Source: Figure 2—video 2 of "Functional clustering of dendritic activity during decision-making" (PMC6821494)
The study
The authors use a custom two-photon microscope to image calcium in the dendrites and spines of single pyramidal neurons in the anterior lateral motor cortex of head-fixed mice. The mice feel a pole with their whiskers (sample), wait (delay), then lick left or right (response).

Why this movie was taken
It is an example recording from one layer 5 neuron (Chrna2-OE25-Cre x ZtTA x Ai93 mouse) expressing the calcium sensor GCaMP6f, which is brighter when calcium rises. Top: motion-corrected fluorescence (arbitrary units) in small tiled imaging fields placed along selected stretches of the apical tuft, plus a separate field on the apical trunk, imaged as a reference. Black areas were not imaged. Labels mark the trunk, one spine (circle) and one dendrite segment (arrow). Bottom: ΔF/F of trunk (white), spine (yellow-green) and dendrite (magenta), with task periods marked; ITI is presumably the inter-trial interval. The sequence rate is about 14-15 Hz; the printed clock runs from 0.00 to 11.77 s. Scale bar 20 µm.

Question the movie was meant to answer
How does calcium activity in the tuft branches and a spine compare, in time and place, with activity in the trunk?

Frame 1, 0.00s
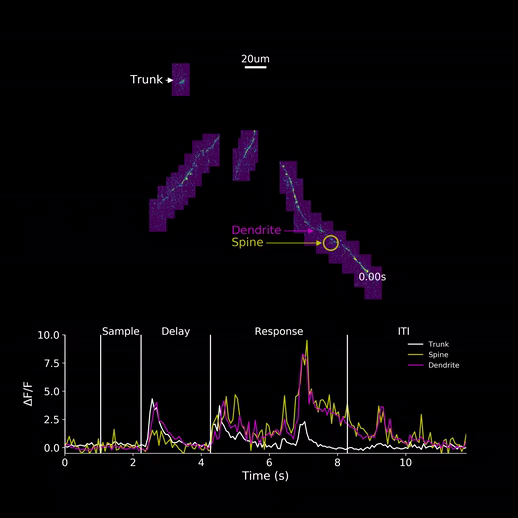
A single layer 5 pyramidal neuron in the anterior lateral motor cortex is being sampled at its apical trunk and at stretches of its tuft. The trunk links the tuft to the cell body. In such neurons, spikes from the soma can travel back up the trunk and open voltage-gated calcium channels in the branches. Synaptic input to the tuft can also admit calcium locally, through NMDA receptors in single spines or through regenerative dendritic spikes across a branch segment. GCaMP6f reports the calcium but not its source, and it lags and outlasts the electrical event. Comparing trunk, dendrite and spine therefore asks which signals the whole arbor shares and which belong to one branch or spine as the mouse feels the pole, waits and licks.

The neuron is now at rest before the sample period: trunk, spine and dendrite all sit near zero ΔF/F, and the tuft branches are faint, thin lines. The few brighter spots along them probably reflect resting sensor fluorescence in spines or thicker shaft, since one frame cannot show activity. The plot already displays the whole trial, with trunk and dendrite rising similarly early in the delay, but the dendrite and spine far exceeding the trunk near 7 s.

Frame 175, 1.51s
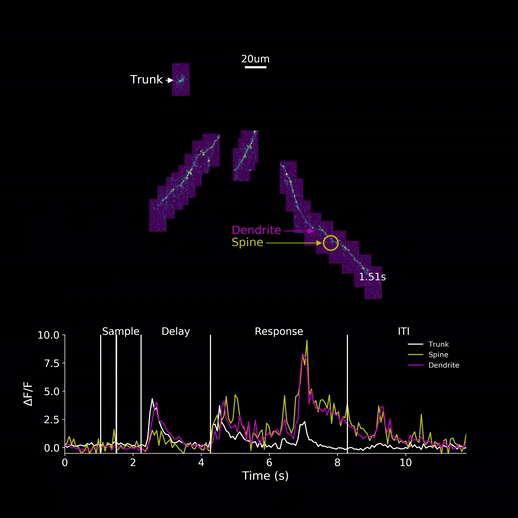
The neuron stays almost quiet as the mouse enters the sample period at about 1 s: trunk and dendrite ΔF/F remain close to zero roughly half a second after pole exploration can begin. Touch-related input, if it reaches this cell yet, is therefore not driving a large spike burst or a strong event in the labelled branch. A few isolated spikes could still go undetected.

The spine shows a brief rise to about 1.6 just before 1.5 s without a matching rise in the dendrite. This could be synaptic calcium entry confined to the spine head, but it lasts only about one sample, whereas GCaMP6f transients usually decay over several. Photon noise from so small a volume is at least as likely.

The other two tuft stretches look somewhat brighter now than in the preceding second, while the labelled branch does not. That hints at weak calcium entry restricted to those branches, but they have no plotted trace, so it needs to persist to count.

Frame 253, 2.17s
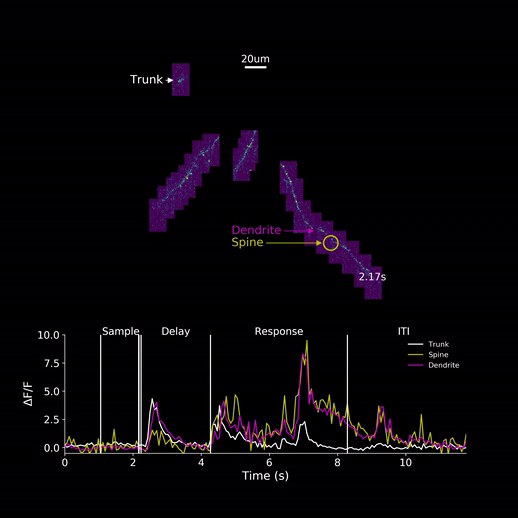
The neuron stays near rest through the remainder of the sample period, so pole contact has not yet recruited a large calcium event in the trunk or the labelled branch. Trunk, dendrite and spine ΔF/F all stay close to zero up to 2.17 s, just before the delay begins. Subthreshold input or isolated spikes could still be present, since GCaMP6f reports calcium rather than voltage.

The spine does not repeat its brief rise, which keeps photon noise the likelier reading, though a single synaptic release event is not excluded.

The two unlabelled tuft stretches dim back over the first few tenths of a second. That fade would suit a small GCaMP6f transient being cleared as pumps and buffers lower calcium, perhaps from a few back-propagating spikes or local input. Without traces for these branches, noise or a slight focus shift remains possible, and there is no sustained activation.

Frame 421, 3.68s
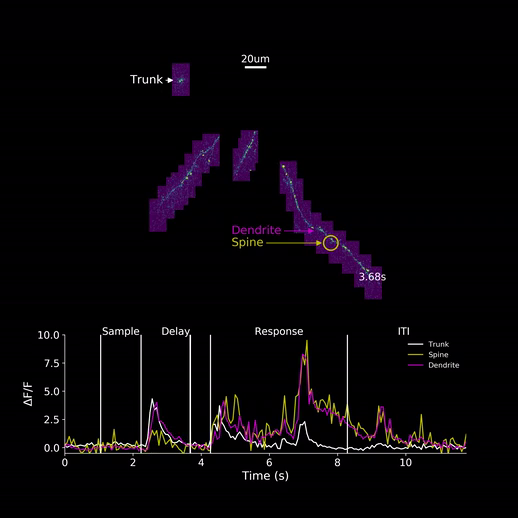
Early in the delay the neuron fires a calcium event shared across the arbor, most simply explained by a burst of back-propagating spikes, perhaps joined by a tuft calcium spike. Trunk ΔF/F starts to climb near 2.4 s, about 0.15 s after the delay begins, and peaks at about 4.3. The labelled dendrite reaches about 4.0 roughly a tenth of a second later, and all three tuft stretches are bright along their length by 2.57 s. The short middle stretch leads at 2.43 s, with the upper part of the labelled branch just beginning to rise; the long unlabelled stretch and the labelled dendrite follow one sample later.

A single spike crosses the arbor in milliseconds, so the lag probably reflects later spikes of a burst recruiting distal calcium channels, or slower calcium build-up.

The spine reaches only about 1.5, so it shows no sign of strong extra synaptic calcium entry, though its trace is noisy. Calcium is then cleared, more slowly in the dendrite than in the trunk. Both make a small second rise near 3.35 s (dendrite about 1.0, trunk about 0.6) and are near baseline by about 3.6 s. A short piece of the labelled branch just past the spine clears slowest, staying bright until about 3.3 s. The neuron therefore shows no sustained calcium signal through the delay.

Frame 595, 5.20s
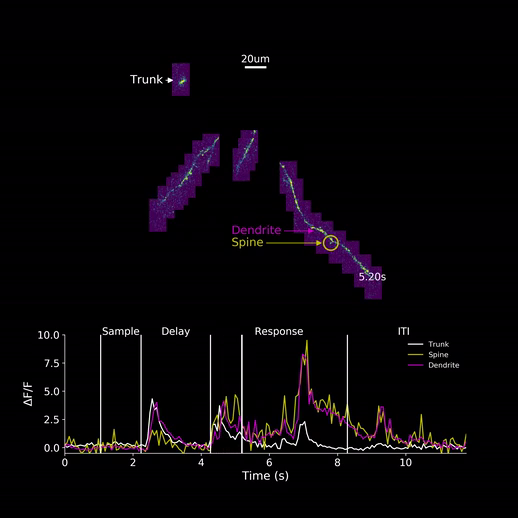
The neuron stays quiet for the rest of the delay, then fires a second, two-step arbor-wide event almost as soon as the response period opens at about 4.28 s. Trunk ΔF/F reaches about 2.1 within roughly a tenth of a second, dips to about 1.5, then peaks near 3.7 at 4.54 s. The labelled dendrite barely answers the first step (about 1.5) but peaks at about 4.1 a tenth of a second after the second. All three tuft stretches brighten by 4.41 s and more strongly by 4.60 s. Two closely spaced bursts of back-propagating spikes, driven by the go signal or licking commands, are the likely source, the second recruiting distal calcium channels better; the movie shows neither licks nor spikes.

The spine now behaves differently from in the delay event: it rises to about 2.9 during the first step, ahead of its dendrite, then reaches about 4.5, and again about 4.7 near 5.0 s while the dendrite stays near 2. These rises span a few samples, so synaptic calcium entry, perhaps through NMDA receptors, is more plausible than for the earlier blip, but noise remains possible.

By 4.93 s the unlabelled stretches have dimmed more than the labelled branch, hinting at branch-specific calcium entry or slower clearance. Near 5.13 s the trunk rebounds to about 1.4, the dendrite to about 2.8, and all three stretches brighten again, which suggests further spikes shared across the arbor. The spine's second rise began about a tenth of a second before this rebound.

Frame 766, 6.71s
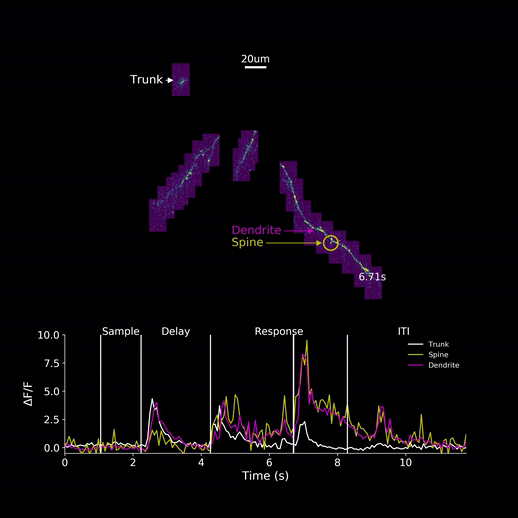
The neuron's second event decays, then a smaller one follows in which the tuft carries proportionally more calcium than the trunk. Trunk ΔF/F falls from about 1.3 to below 0.5 by about 5.8 s. The labelled dendrite swings between about 0.3 and 2.4 until 5.8 s, then holds near 1 to 1.5 until about 6.3 s. From about 5.4 to 6.1 s both unlabelled stretches become dimmer than they were before the sample period and their fine structure weakens. Clearance should only return them to rest, so this is probably a brief focus shift, perhaps from licking. The branch difference and the dendrite's swings are therefore weak evidence for local calcium entry in this window.

Near 6.4 s, with the unlabelled stretches visible again, the trunk reaches only about 0.8, while the dendrite reaches about 2.4 and the spine about 4.6. The middle stretch and labelled branch brighten clearly and the long unlabelled stretch weakly, so this event is not confined to the labelled branch. A few back-propagating spikes probably contributed, with synaptic input perhaps boosting distal calcium channels. In the delay event, by contrast, dendrite and trunk peaked at similar levels and the spine stayed low. The spine's excess could be NMDA-receptor calcium entry, but it is brief and noisy. By 6.71 s most of the tuft has dimmed again, the labelled branch least.

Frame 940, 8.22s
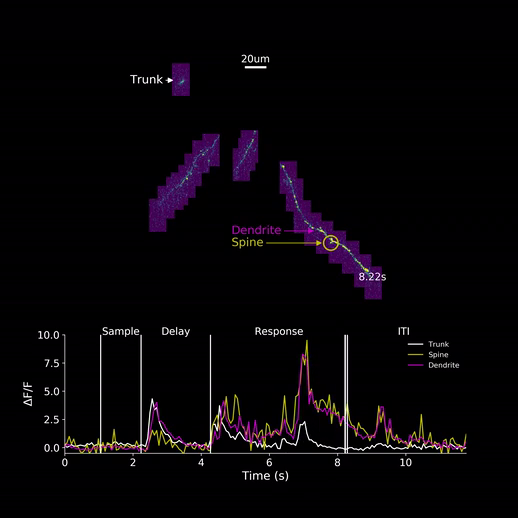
The neuron now produces its largest event, which looks like arbor-wide activation combined with strong, lasting calcium entry in one part of the labelled branch. By 6.97 s the trunk and all three tuft stretches are bright. Trunk ΔF/F peaks at only about 2.3, below its delay peak, while the dendrite reaches about 8.3 and the spine about 9.5. Back-propagating spikes probably coincided with synaptic input to this branch, triggering an NMDA or calcium dendritic spike. The spine reaches about 4.5 a sample or two before the dendrite's steep rise, so local input may have helped trigger it, though its noise limits that reading.

Calcium then separates by branch, and also along the labelled branch itself. By 7.43 s the unlabelled stretches have dimmed and the trunk is near zero by about 7.7 s. The upper end of the labelled branch dims almost as early, losing half its added brightness by about 7.1-7.3 s, and its middle by about 7.5 s. Around the labelled dendrite, the spine and the shaft beyond, brightness stays high until about 8 s or later, longest just past the spine. Dendritic ΔF/F declines only from about 3.5 to 2.5 by 8.22 s, with the spine broadly following. A fast fall then a slow shoulder, in a stretch several tens of micrometres long, suggests continued local entry, such as a plateau potential or persistent input. The same part cleared somewhat more slowly than the upper branch after the delay event too, so slow local clearance after a large load could contribute.

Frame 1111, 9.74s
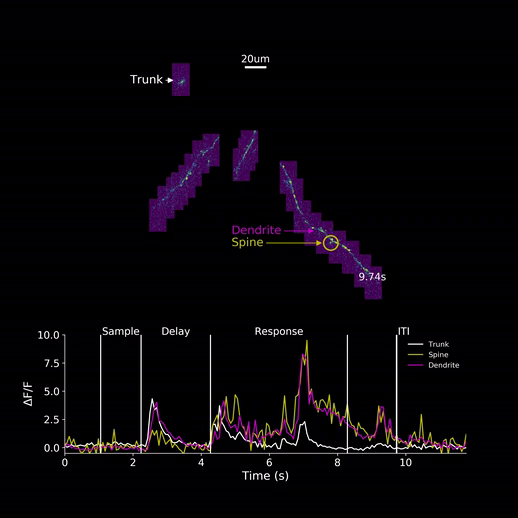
The sustained part of the labelled branch loses its calcium signal as the response period ends near 8.3 s, and the branch then joins a tuft event that barely reaches the trunk. From 8.22 to about 8.8 s the dendrite drifts from about 2.5 to 0.8 while the trunk stays near zero, as if local input or a plateau were tapering off. The spine departs from it twice: it jumps to nearly 4 at the period boundary and takes two or three samples to fall back, then rises to about 2.2 at 8.63 s and decays over about 0.25 s. The second, with its gradual decay, looks more like a calcium transient in the spine than single-sample noise.

Near 9.2-9.3 s the dendrite and spine both reach about 3.6, the middle stretch brightens strongly and the long unlabelled stretch weakly, yet the trunk rises to only about 0.4. In the delay event the trunk matched a dendritic peak of this size. Distributed synaptic input or tuft calcium spikes that spread poorly into the trunk could explain this. A tuft input evoking one or a few spikes could too: in slices of visual cortex, a single spike evoked by layer 1 stimulation often gave tuft calcium signals but none detectable at the soma (PMC6974354).

The dendrite's second rise, to about 2.6 near 9.55 s, has no counterpart in the other stretches. It falls below 1 by 9.74 s, while the shaft just past the spine stays bright. Quick clearance in the dendrite makes continued entry more plausible for the earlier shoulder, although the load then was larger.

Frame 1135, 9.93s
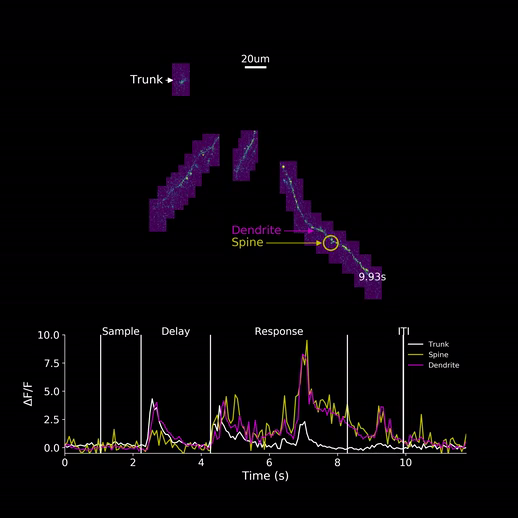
The neuron is settling back toward rest between trials, and the labelled dendrite shows no new event. Dendritic ΔF/F stays below about 1 and the trunk near zero from 9.74 to 9.93 s, while the spine tracks the dendrite within its noise. The two unlabelled stretches are back near rest, so the tuft activity before this has not built into an arbor-wide response or a second plateau. Pumps and buffers are probably removing the last of that calcium.

Two small places on the labelled branch do not follow. A piece of shaft some 15-20 µm past the spine is still well above its resting brightness and fades only slowly. It also cleared slowly after the delay event, so it may be a site of repeated local input or of slow clearance. At the upper end of the branch, one small spot becomes brighter from 9.80 s and stays bright through 9.93 s, while the shaft below it does not brighten. Lasting three samples, it could be synaptic calcium held in a single spine, but it has no plotted trace and lies at the edge of the imaged strip, so noise or slight movement remains possible.

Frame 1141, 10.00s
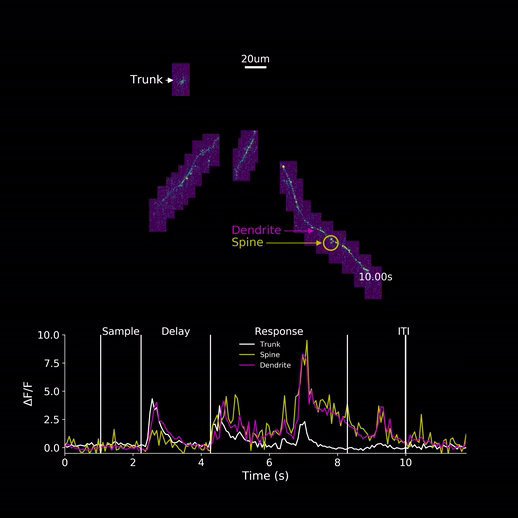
The neuron stays near rest in the inter-trial interval, with no new event over this single sample of about 0.07 s. Trunk, labelled dendrite and spine ΔF/F all lie within about 0.5 of zero at 10.00 s, and none of the three tuft stretches brightens along its shaft. The labelled dendrite has therefore cleared most of the calcium from the 9.2-9.5 s activity, and neither back-propagating spikes nor a branch-wide dendritic spike has visibly reloaded it. The shaft just past the spine is the last part to clear and is still above its resting level. The smoother look of the strips is not a calcium change, since the plotted traces do not follow it.

The small spot at the upper end of the labelled branch remains bright for a fourth sample, making photon noise less likely. Calcium retained in one spine after synaptic input is possible, but without a trace, resting sensor fluorescence brought into view by slight movement would explain it equally well.

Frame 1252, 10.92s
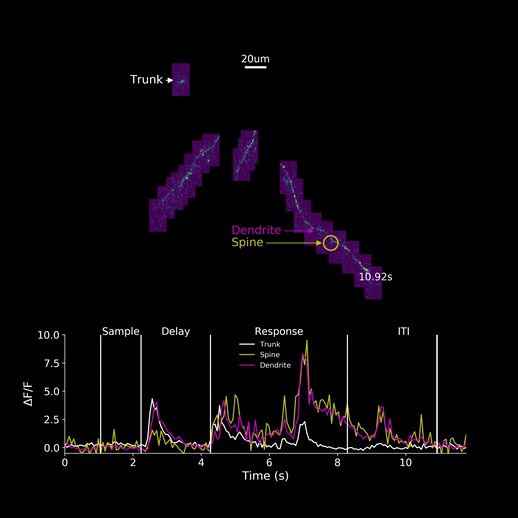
The neuron remains near rest through most of the inter-trial interval, with no arbor-wide event and no branch-wide dendritic spike, but one end of the middle tuft stretch lights up locally. From 10.00 to 10.92 s the trunk stays close to zero, while the labelled dendrite stays below about 1.1 and drifts down toward baseline, as does the shaft just past the spine by about 10.4 s. This suits clearance of the calcium left from the earlier tuft activity, perhaps with a little residual input.

From about 10.4 to 10.7 s a few micrometres at the lower end of the middle stretch become bright, peaking near 10.5 s, while the rest of that shaft changes little. The same place flared during the tuft event at 9.2-9.3 s. A rise and fall over several samples at one place suits calcium entry at one or a few active synapses, although an overlapping process from another cell cannot be excluded.

The labelled spine rises to about 2.9 at 10.46 s, in the same moment but on another branch, and its parent dendrite does not follow. It falls back within about one sample, faster than GCaMP6f usually decays, so it could be brief synaptic entry, noise or momentary movement.

The small spot at the upper end of the labelled branch falls back to its usual brightness by about 10.25 s. A signal of about 0.4 s that rises and ends could be calcium in a single spine, or slight movement.

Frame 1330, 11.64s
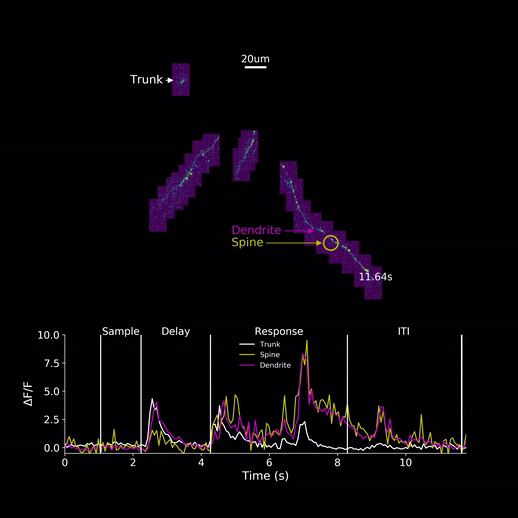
The neuron as a whole has returned to rest. From 10.92 to 11.64 s trunk and labelled dendrite ΔF/F stay close to zero, and none of the three tuft stretches brightens along its shaft. The labelled branch recovers to the same baseline as before the sample period, so its prolonged response-period signal was a reversible calcium load that pumps and buffers cleared, rather than lasting damage or a drifting baseline.

The spine only flickers, between about −0.5 and 0.9, with no clear matching dendritic change. That spread is a rough measure of its noise at rest. The 1.6 blip in the sample period lies not far outside it, while the rise to 2.9 at 10.46 s lies well outside.

The spot at the upper end of the labelled branch is at its usual resting brightness. In the last two samples, from about 11.58 s, a small spot on the labelled branch some 15-20 µm past the spine brightens about threefold, at the place that was slowest to clear earlier. It may be renewed local calcium entry, but two samples cannot settle it.

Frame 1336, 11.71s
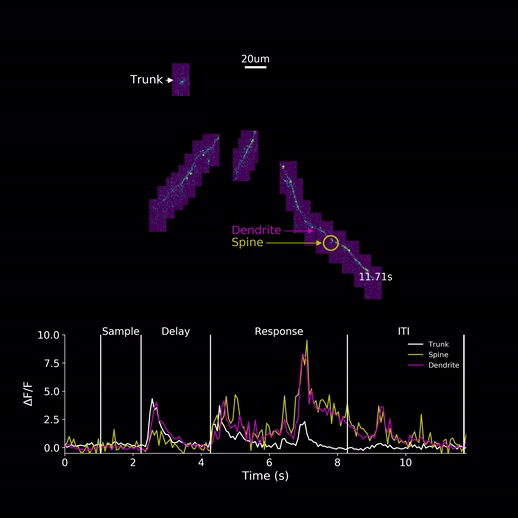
The neuron stays at rest over this single sample of about 0.07 s, apart from one small site. Trunk, labelled dendrite and spine ΔF/F remain near zero within their noise, and no tuft stretch brightens along its shaft; the smoother look of the strips is not matched by any calcium change in the traces. Most spots along the branches, including the one at the upper end of the labelled branch, persist near their usual brightness, as expected of resting sensor fluorescence. The spot just past the spine stays bright for a third sample, so single-sample noise is unlikely there, and local calcium entry is plausible.

The trial thus ends with little calcium left from the earlier events. Trunk and dendrite reached similar peaks early in the delay and at the start of the response, but later in the response and after it the labelled branch carried calcium the trunk barely shared. The spine mostly followed its branch, with a few brief departures that could be synaptic entry or noise. In layer 5 neurons of visual cortex nearly all tuft calcium events were shared between branches and with the soma, and branch-specific ones were under 3% and mostly small (PMC6974354), so the large local hold after 7 s would be unusual by that standard. Back-propagating spikes alone probably do not explain it, though one trial without voltage recordings cannot identify the added source.

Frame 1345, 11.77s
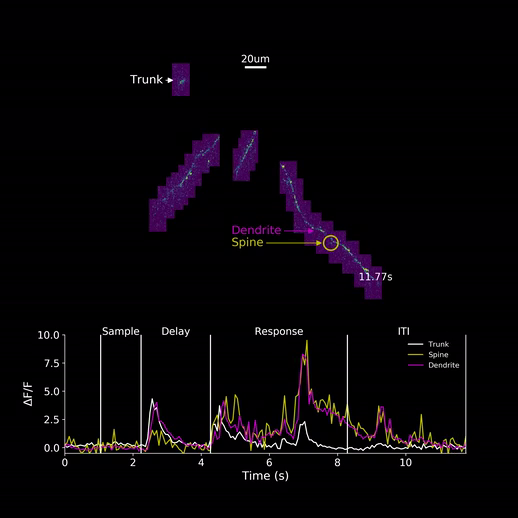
The neuron is near rest at the end of the recording, with no arbor-wide event over this last sample of about 0.07 s. Trunk ΔF/F stays near zero and none of the three tuft stretches brightens along its length. The spine ticks up to about 1.2 and the labelled dendrite to about 0.5, while the spot just past the spine remains brighter than at rest. A small local calcium rise in this part of the branch may be starting, but the spine and dendrite changes rest on one sample and are close to their noise.

With the trunk at baseline and the labelled branch close to it, the changing balance between them is more telling than any single peak, because ΔF/F in a thick trunk and a thin branch does not compare calcium directly. The dendrite-to-trunk ratio was about 1 in the delay event, nearly 4 near 7 s and about 9 near 9.2 s. A fixed difference in thickness could not produce that change, so tuft calcium entry was probably partly independent of the trunk's. GCaMP6f could exaggerate it, since it detected low-frequency spiking poorly at the soma of layer 5 neurons in slices (PMC6974354), so a high ratio does not prove that the cell stayed silent.

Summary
This layer 5 pyramidal neuron can load its apical tuft with calcium through back-propagating spikes, which the trunk shares, and through synaptic input or dendritic spikes, which may stay in the branches. GCaMP6f reports calcium, not its source. The neuron was near rest through the sample period (to about 2.2 s), apart from a weak rise in the two unlabelled stretches at 1.5 s. Early in the delay, trunk and labelled dendrite rose together (peaks about 4.3 and 4.0, 2.4-2.8 s), then cleared by about 3.6 s. A two-step arbor-wide event began as the response period opened (about 4.3 s), with a shared rebound near 5.1 s. A smaller event near 6.4 s and the largest, near 7 s, favoured the tuft: at 7 s the dendrite reached about 8.3, the spine 9.5 and the trunk only 2.3. The part of the labelled branch around and beyond the labelled dendrite and spine then held calcium until after 8.2 s, while the upper end of the same branch, the other stretches and the trunk cleared within about 0.7 s. Tuft activity at 9.2-9.5 s barely reached the trunk. Near 10.5 s one end of the middle stretch flared locally. Trunk and dendrite were near baseline by about 11 s.

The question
Tuft and trunk calcium share some events but not a fixed relationship. In the delay and early response events they rose almost together with similar peaks, the dendrite peaking about 0.1 s later. Near 7 s the dendrite far exceeded the trunk and outlasted it, and near 9.2 s it rose almost alone, although all three tuft stretches brightened, one weakly. Calcium differed along a branch as well as between branches. The spine mostly followed its branch, except for a weak delay response and separate rises near 4.4, 5.0, 8.6 and 10.5 s. The movie answers partly: the frames around 2.4-2.8, 4.3-5.2, 6.9-8.2 and 9.2-9.5 s show the comparison, but it covers one trial, with a noisy spine, no traces for two stretches, and a probable focus shift at 5.4-6.1 s.

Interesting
1. The spine responded weakly in the delay event (about 1.5 against 4.0 in the dendrite) but matched or exceeded the dendrite near 7 s. Its synapse may have been active only in the later event. Simple contamination from the shaft should not change so much. Confidence: low to moderate. Test: compare many trials, with glutamate imaging at the same spine.

2. After 7 s the labelled dendrite kept a shoulder of about 2.5-3.5 until 8.2 s, while the upper end of its own branch dimmed by about 7.3 s. The hold was longest just past the spine, a site that also cleared slowest after the delay event. This could be a local NMDA-receptor plateau or repeated input, or slow local clearance after a large load. Confidence: moderate to high that it was confined to part of the branch, low on mechanism. Test: branch voltage imaging, or blocking NMDA receptors within the cell.

3. The tuft brightened near 9.2 s, about a second after the response period, with little trunk signal. In visual cortex almost all tuft events are paired with somatic ones, and a single spike evoked by layer 1 input can give a tuft signal without a detectable somatic one (PMC6974354). Tuft input that drove very few spikes, or none, could therefore explain this. Confidence: moderate for the mismatch, low for the cause. Test: record somatic spikes simultaneously, track licking and movement, and check for focus shifts.

